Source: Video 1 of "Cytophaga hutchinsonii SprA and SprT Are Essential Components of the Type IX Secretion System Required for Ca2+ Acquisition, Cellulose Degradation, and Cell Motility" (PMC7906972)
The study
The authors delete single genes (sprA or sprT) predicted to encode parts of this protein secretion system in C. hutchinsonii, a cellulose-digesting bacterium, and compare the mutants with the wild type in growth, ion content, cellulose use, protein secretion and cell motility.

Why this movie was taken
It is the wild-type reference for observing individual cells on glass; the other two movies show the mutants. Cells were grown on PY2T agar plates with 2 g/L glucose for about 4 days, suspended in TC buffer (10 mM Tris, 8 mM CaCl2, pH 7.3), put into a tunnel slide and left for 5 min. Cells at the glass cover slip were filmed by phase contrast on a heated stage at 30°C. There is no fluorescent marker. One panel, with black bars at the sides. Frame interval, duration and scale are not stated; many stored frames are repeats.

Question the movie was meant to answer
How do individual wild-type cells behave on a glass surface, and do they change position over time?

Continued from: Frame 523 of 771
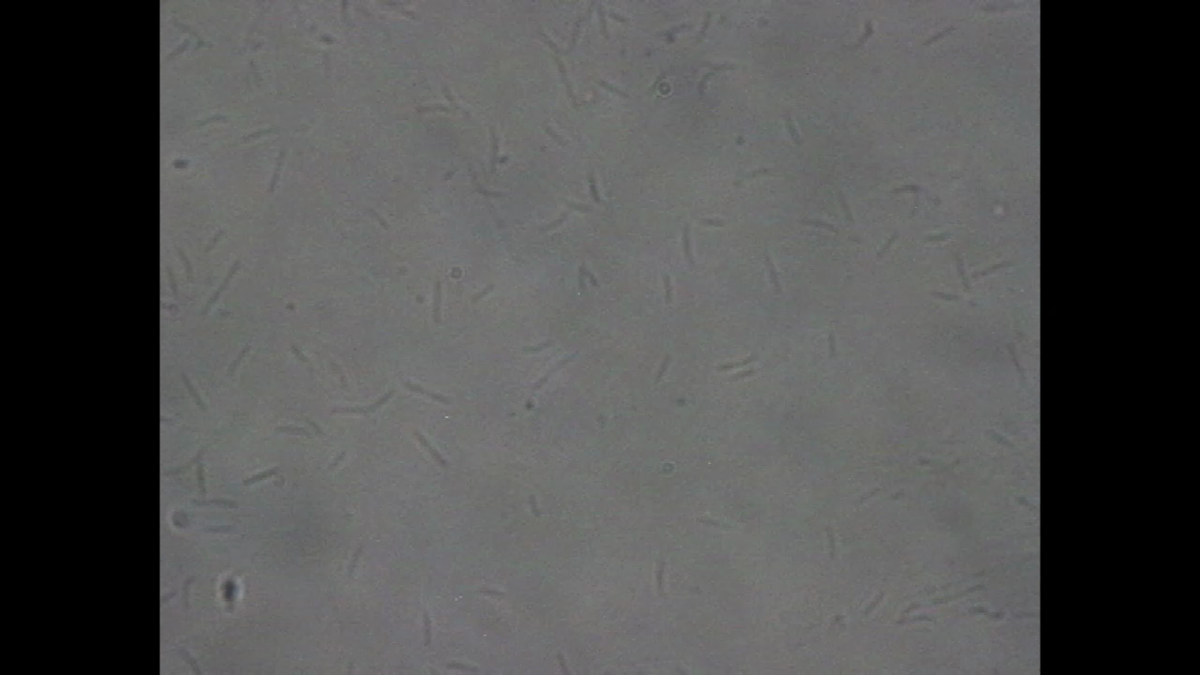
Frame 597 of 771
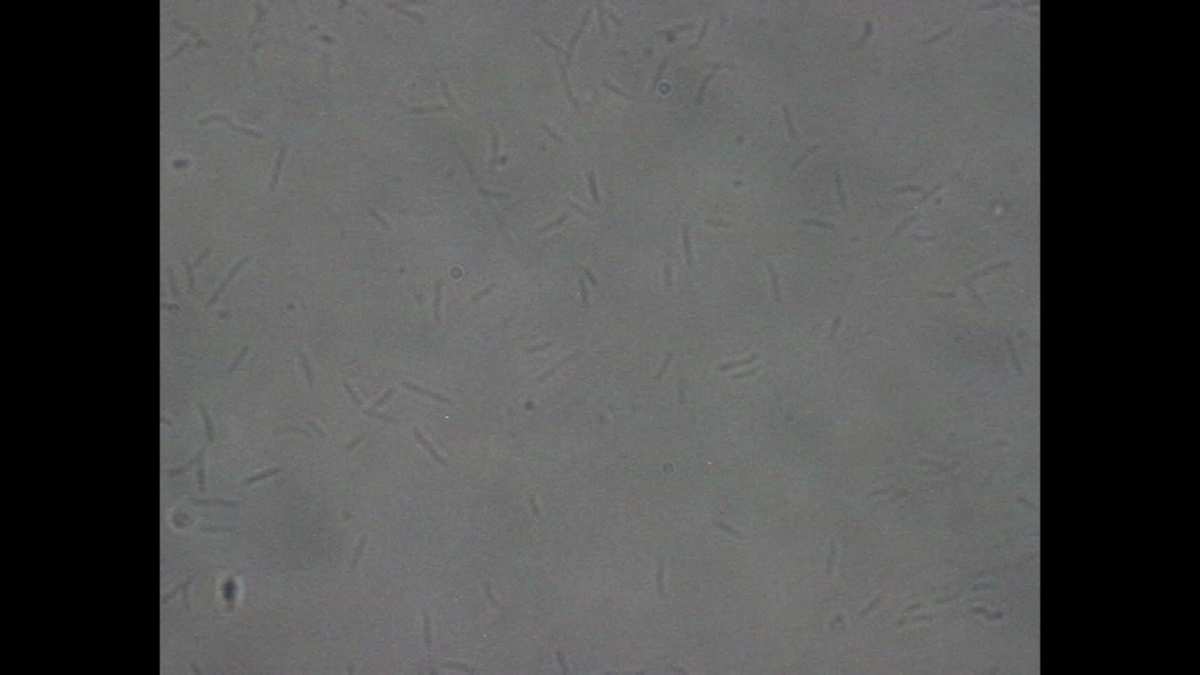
Contacts between these cells keep forming and changing as individuals glide. On the left, the flat rod that had met a slanted one holds that end contact until near mid-interval, then slides on past it by over half a cell length, so the slanted rod's end now touches the middle of its flank. The slanted rod stays put, so the junction was a temporary meeting rather than a division site. Near the upper left edge, a rod slides lengthwise and joins the end of its curved neighbour. At the left edge, another slides down by most of a cell length until it reaches a junction of nearly fixed cells.

The third fan rod, far from the fan, moves on by over another cell length, then lies slanted beneath a steep cell. Opposed travel persists on the right: a slanted rod holds still, then late in the interval climbs along its axis toward the angled pair, while a steep rod slips down past its nearly fixed partner, becoming too faint to follow before a rod reappears beyond it, probably the same cell after lifting slightly.

Farther down the right side, a slanted rod dims, swings to the opposite slant and ends short and faint, consistent with one pole staying attached while the body lifts. Brownian motion could drive that swing. Many other cells remain in place.

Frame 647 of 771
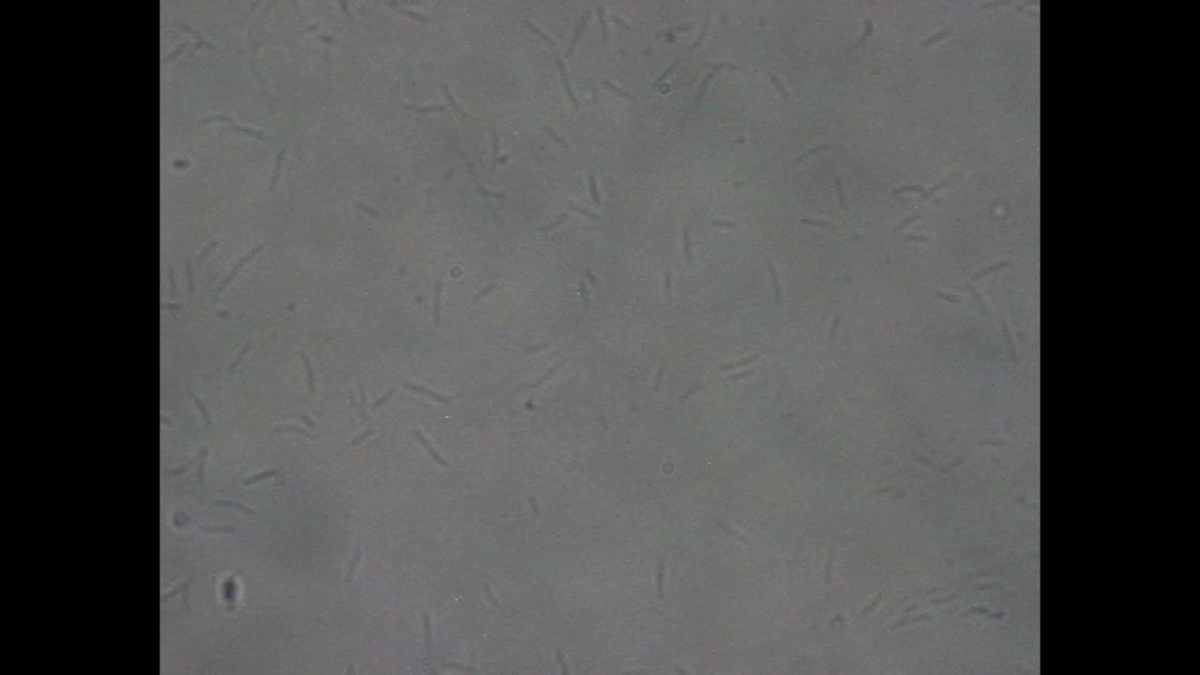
Gliding and bending occur together in one cell. At lower left, a nearly flat rod stays straight at first, then from mid-interval bows downward at its leading end and moves lengthwise by roughly a third of its length, while the rod just below barely moves. It was straight shortly before, so this is real flexing rather than rotation of a bent cell, probably because the front was pulled or held differently from the rear.

At upper right, a steep rod climbs steadily by almost a cell length, opening a gap from its lower neighbour. Near the left edge, a long slanted rod advances up its axis, and another draws up and away from an upright rod. Right of the central fan, a steep rod slips downward, so travel remains opposed, as separately powered cells would produce.

In the left cluster, a flat rod disappears around mid-interval, probably lifting off or swinging against its neighbour; two close rods appear there at the end. Most other cells hold position.

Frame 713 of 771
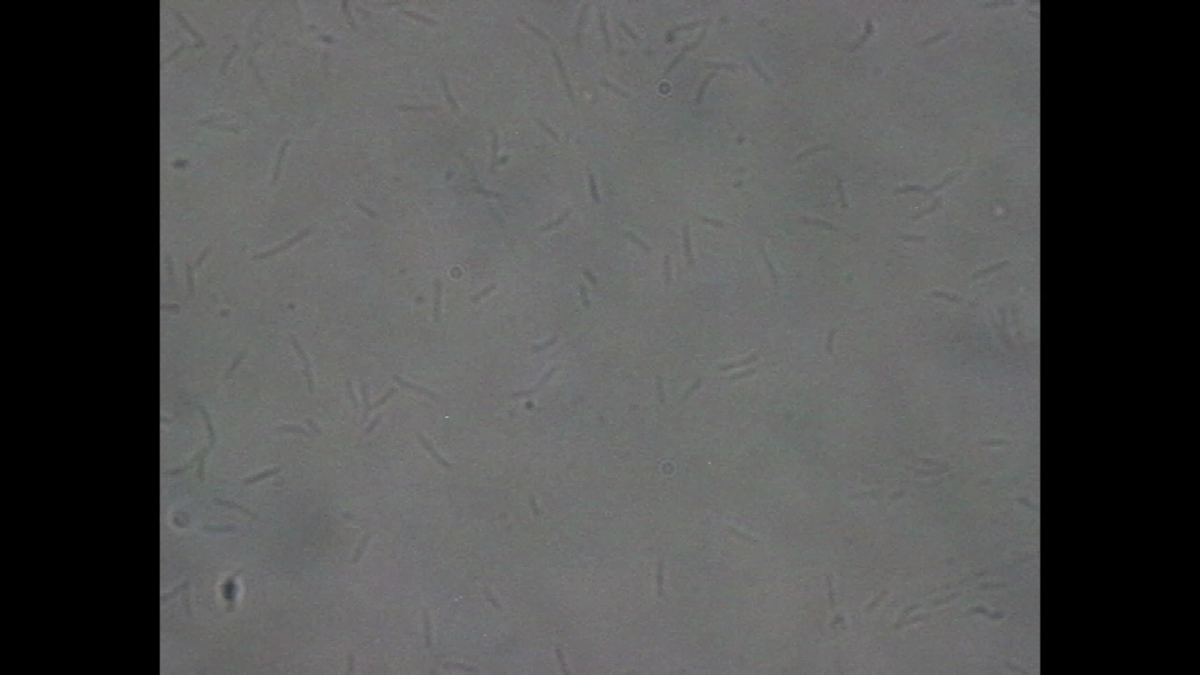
Gliding here includes a clear departure from the loose trio of cells above and to the left of the central fan. Its short lower-right rod, long at rest against its neighbour, slides steadily down and away along its axis by nearly two cell lengths, while the other two members stay almost fixed. Flow would probably have displaced those neighbours too, and a sustained one-way run fits motor-driven travel better than Brownian motion. On the left, the long slanted rod keeps its earlier heading for most of another cell length. Its front flattens first while its rear is still slanted, so the front may be steering a body still gripped behind.

Contacts rearrange again. Toward the right edge, a rod slips away from its nearly stationary angled neighbours and ends alongside a steep rod. At upper left, the end-to-end pair comes to overlap around mid-interval, supporting a temporary contact.

Below the close parallel pair right of centre, the rod that tipped repeatedly earlier does so again: it flattens, shortens to a spot, and is a slanted rod once more at nearly the same place by the end. It probably swung up on one held pole and lay down again. Many other cells hold position.

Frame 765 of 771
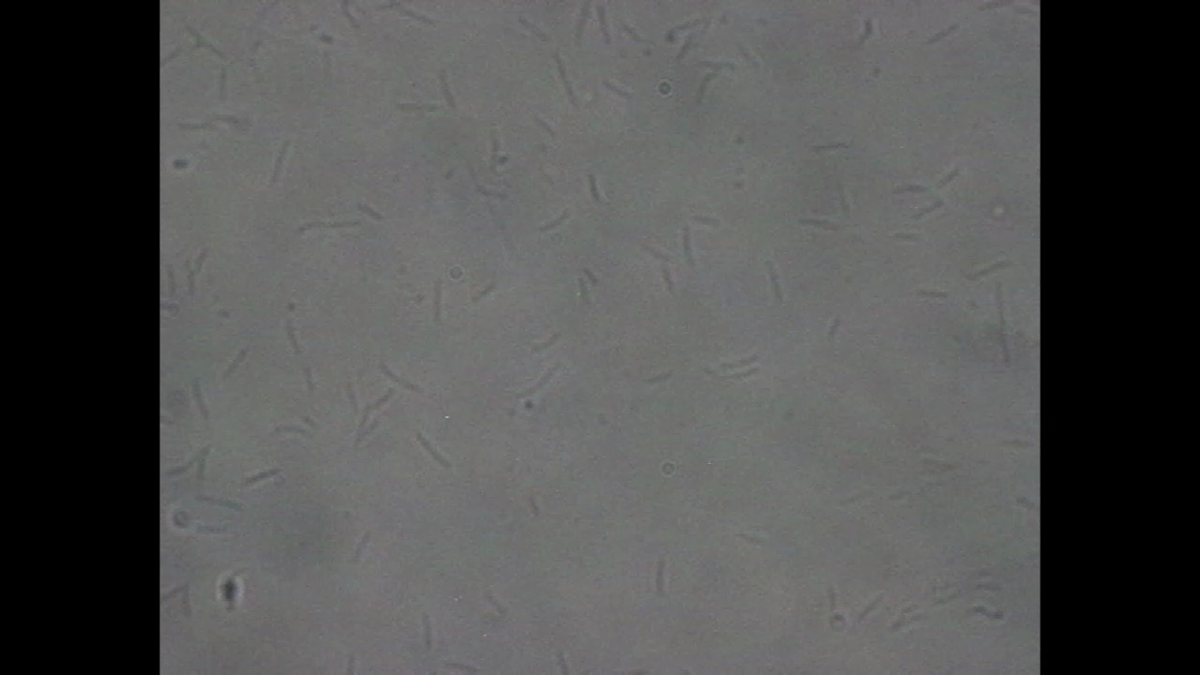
Gliding stays intermittent and cell by cell to the end. On the left, the long slanted rod holds its heading for a third interval, advancing steadily by roughly two thirds of a cell length. Its front flattens while its tail still bends downward, supporting the idea that the front steers and the rear follows. Near the left edge, a curved rod draws up from the junction it shared with two nearly fixed cells and straightens.

Contacts remain reversible. The overlapped pair at upper left slides back out toward end to end, and the rod that left the loose trio runs on a little until it meets a steep cell of the central fan. Beside the close parallel pair, the rod that tips swings through upright and reaches the pair's end, while its neighbour shortens to a spot and then lies flat; Brownian motion could aid both turns.

Wild-type cells thus do change position on glass, most convincingly by sustained lengthwise runs, although many stay put. Whether this needs SprA or SprT must come from the mutants.

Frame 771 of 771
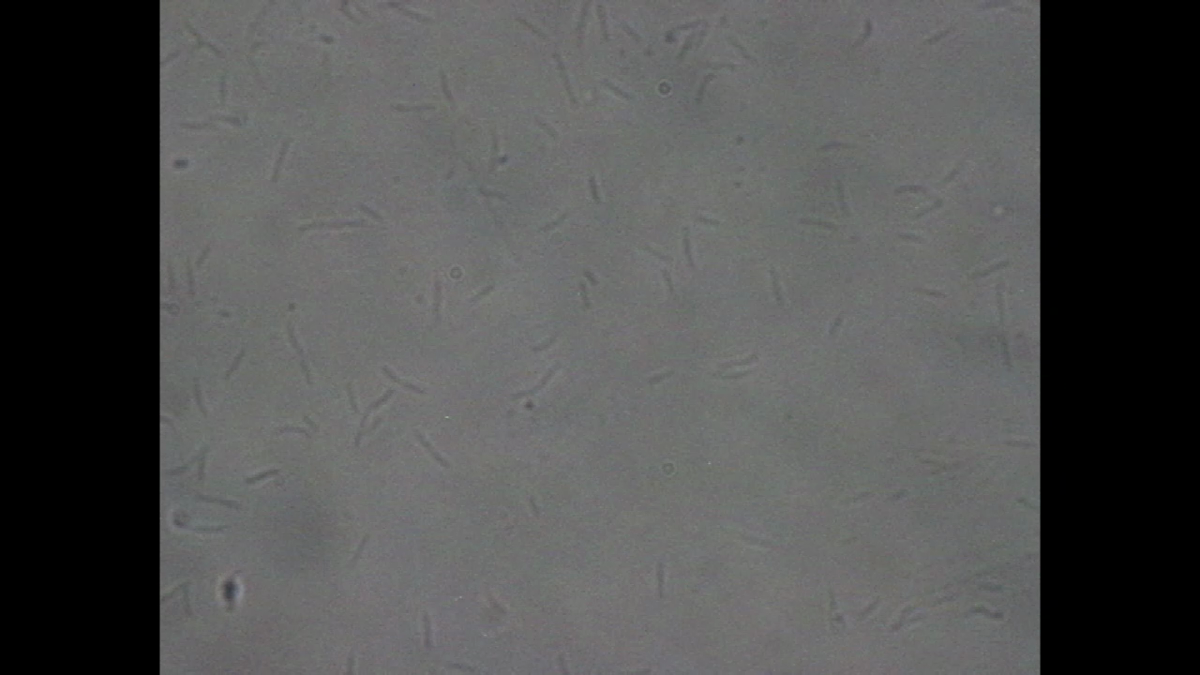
Most cells stay attached in place over these last few frames, and no rod makes a run long enough to count as new gliding. Near the left edge, a slanted rod separates slightly from the upright rod it had been touching, another sign that such contacts are temporary. The long rod beside the dark particle below the fan keeps the bend it already had near its lower end, so its flexible body is probably still held or pulled unevenly there. Brownian motion could explain shifts this small.

The stored frames here hold only one new image, so the interval is too brief to show whether motors have paused or attachments have tightened. It therefore leaves the baseline as it stood: wild-type cells change position on glass through intermittent, individual runs, separated by periods of holding still.

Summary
Wild-type *C. hutchinsonii* cells hold to glass along their flanks or by one end and change position one by one, mostly along their own axes. In related gliders, a proton-driven motor moves surface adhesins exported by the type IX system; similar machinery probably acts here but is not visible, and the SprB-like adhesin is reported to be dispensable in this species [PMC8564354]. At frame 1 separate rods lie in all directions. From the first interval a nearly flat rod at the left edge sets out and keeps one heading to frame 597, over four cell lengths, past cells that hardly move. The upper rod of the central fan travels about three lengths by frame 523, a third fan rod follows mainly over 291–597, a rod from a nearby trio moves nearly two lengths over 647–713, and a long rod on the left advances and bends over 597–765. Other rods slide back and forth. Of 73 rods that could be followed for about a third of the movie or more, 38 shifted by over half a length and 26 stayed within about a third. Some cells tip onto one pole and lie down again. Real times and speeds are unknown because the frame interval is not stated; the file holds only about 96 distinct images.

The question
Yes: individual wild-type cells change position on glass, intermittently and independently, while roughly a third barely move. The best evidence is lengthwise travel beside nearly stationary neighbours at frames 55, 217, 407, 457, 713 and 765, with opposed directions at 109, 217 and 647 arguing against flow; the image itself does not drift. Among rods that could be followed, lengthwise displacement is about seven times the sideways displacement.

It only partly answers how they move. Sustained lengthwise runs favour active gliding. Followed the same way, rods in the paper's two mutant movies almost never shift by half a length (0 of 30 and 1 of 59), so Brownian motion of attached cells is unlikely to explain the wild-type runs, though it could aid pivots, and the mutants could also differ in adhesion. This movie alone cannot show a need for SprA or SprT, or give speeds, and some identities are uncertain where rods fade.

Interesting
1. Neighbouring cells differ lastingly: some rods keep the same place from frame 1 to 771 while others travel several lengths. Adhesin number, motor state or viability may vary. I am confident of the difference, not its cause. Track cells with viability and membrane-potential dyes, then add a proton uncoupler: motor-driven runs should stop, Brownian swings persist.

2. The leading end may steer. A rod bows at its front (frame 647), and the long left rod flattens in front while its tail still bends (frames 713 and 765). Grip may be concentrated forward. I am moderately sure of the flexing, unsure of the steering. Interference reflection microscopy could map contact, and labelled surface proteins could show adhesin movement.

3. Cells reverse and tip. About 22 of the 73 followed rods moved back along their axis by a third of a length or so, and a rod below the fan repeatedly shrinks to a spot and lies down at a new angle (217, 291, 457, 713). *F. johnsoniae* on glass also shows back-and-forth motion and rare flips [PMC12239597]. Opposing adhesins, or one held pole, could allow a cell to change heading, as might help it explore cellulose. I am fairly sure of both behaviours, less of the cause. Three-dimensional tracking with labelled poles, on glass and on cellulose, would test this.

